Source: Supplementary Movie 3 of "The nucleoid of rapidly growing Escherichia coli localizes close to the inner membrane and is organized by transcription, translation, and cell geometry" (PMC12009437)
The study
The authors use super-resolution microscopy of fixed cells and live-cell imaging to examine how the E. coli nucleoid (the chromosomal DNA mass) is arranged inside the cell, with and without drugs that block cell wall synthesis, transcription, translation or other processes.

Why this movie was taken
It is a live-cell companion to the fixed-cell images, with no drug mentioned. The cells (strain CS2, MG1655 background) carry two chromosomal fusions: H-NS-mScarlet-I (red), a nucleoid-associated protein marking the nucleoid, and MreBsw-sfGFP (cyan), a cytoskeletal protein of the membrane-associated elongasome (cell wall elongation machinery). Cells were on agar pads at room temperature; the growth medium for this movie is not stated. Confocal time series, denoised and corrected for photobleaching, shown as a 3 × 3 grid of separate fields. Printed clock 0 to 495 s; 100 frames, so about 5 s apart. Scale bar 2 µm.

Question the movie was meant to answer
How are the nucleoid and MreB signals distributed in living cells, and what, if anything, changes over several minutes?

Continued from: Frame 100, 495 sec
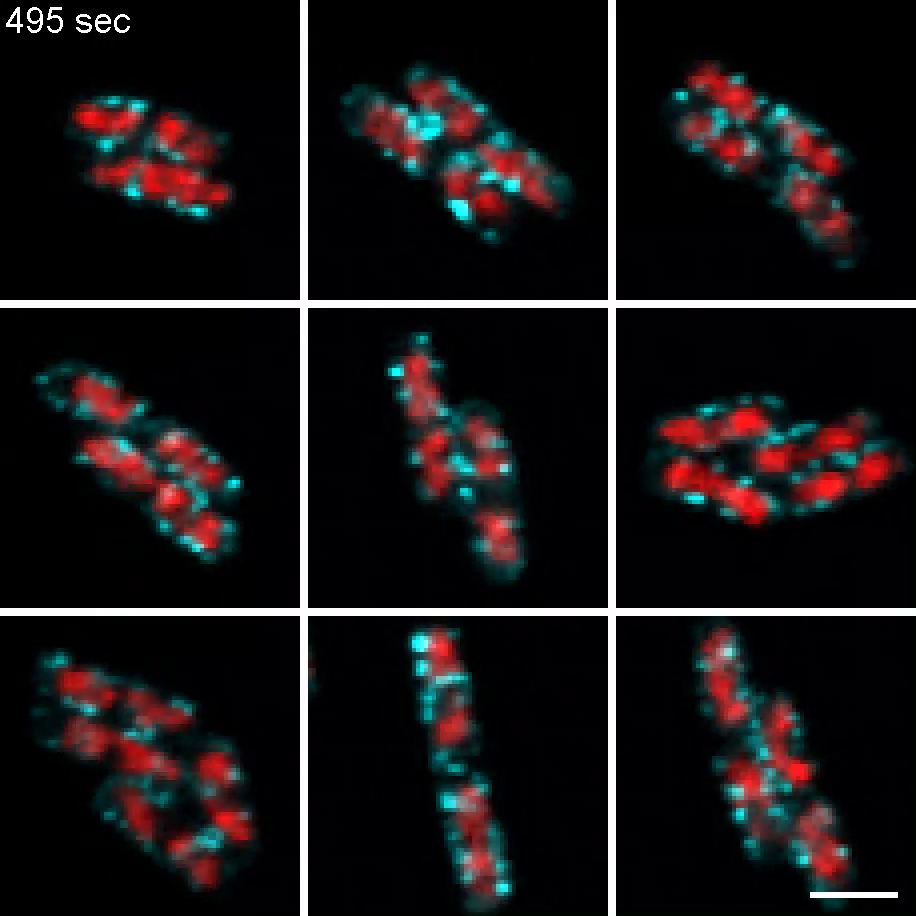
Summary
Each E. coli cell keeps its chromosome as a compact, lobed nucleoid, marked by H-NS, while short MreB filaments on the inner membrane organize side-wall synthesis around it. At 0 s, MreB forms discrete patches along the envelope, and H-NS fills the interior but largely leaves the poles and the gaps between end-to-end cells free. MreB at a given wall site loses half its correlation in about 25 s and all of it by 55-60 s. The loss is partly travel: MreB strong on one side wall tends to be followed by MreB at the same level on the opposite wall about 90-95 s later. For walls about 0.86 µm apart this is a half turn at roughly 14 nm/s, close to the 11-14 nm/s measured in other E. coli cells [PMC7719821]. Clusters also gather and disperse, as at the bottom right contact at 315-360 s and the central-field contact at 410-465 s. The nucleoids keep their territories but change slowly: H-NS in the gap between lobes falls, on average over 15 cells, from about 58% to 41% of the lobe level, as in continuing segregation.

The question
The distribution is clear: MreB lies mostly around the H-NS signal throughout, and its overlap with H-NS probably comes from membrane above or below the DNA. What changes is also clear. MreB exchanges sites within a minute, largely by circling the cell, with assembly and disassembly still possible for any single patch. Slight focus shifts raise haze over nucleoids in most fields at about 205-290, 385-415 and after 470 s, but cannot produce a delayed match between opposite walls. In the companion movie with the MreB inhibitor MP265, MreB changes less and more slowly and no opposite-wall match appears, although those cells are shown at lower magnification; in the companion HU movie the match recurs more weakly. Nucleoids change over minutes: gaps between lobes deepen in 11 of 15 cells, change little in two and become shallower in two. MreB gain or loss at a wall does not predict a change in H-NS beside it, so no patch-by-patch coupling is seen at this resolution. Indirect or slower coupling is neither shown nor excluded.

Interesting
MreB reappears on the opposite wall after a half turn even though no single patch can be followed around a cell. I am confident of the delay, which is absent between mismatched cells and between positions 0.5 µm apart along the cell, and less sure how many filaments complete the trip. TIRF or fast z-stacks, with and without a wall-synthesis inhibitor, would show this.

Nucleoids draw apart within eight minutes in several cells, for example the lowest left middle-row cell, which is nearly continuous at 0 s and clearly divided from 280 s. Segregation by growth and by polysomes accumulating between lobes [PMC12187137] could explain it; DNA turning within the focal plane could contribute. In the lower top-left cell the lobes merge instead. Confidence is moderate; a DNA dye, a ribosome label and z-stacks would help.

In the upper bottom-middle cell, MreB stays beside the interlobe gap on one wall from about 260 to 375 s, twice as long as a typical site, flanks the gap at 360 s and crosses it again at 495 s. This could be early midcell wall growth or chance, because other cells show no general MreB enrichment at their gaps. Confidence is low; imaging FtsZ with MreB for a full cell cycle would test it.

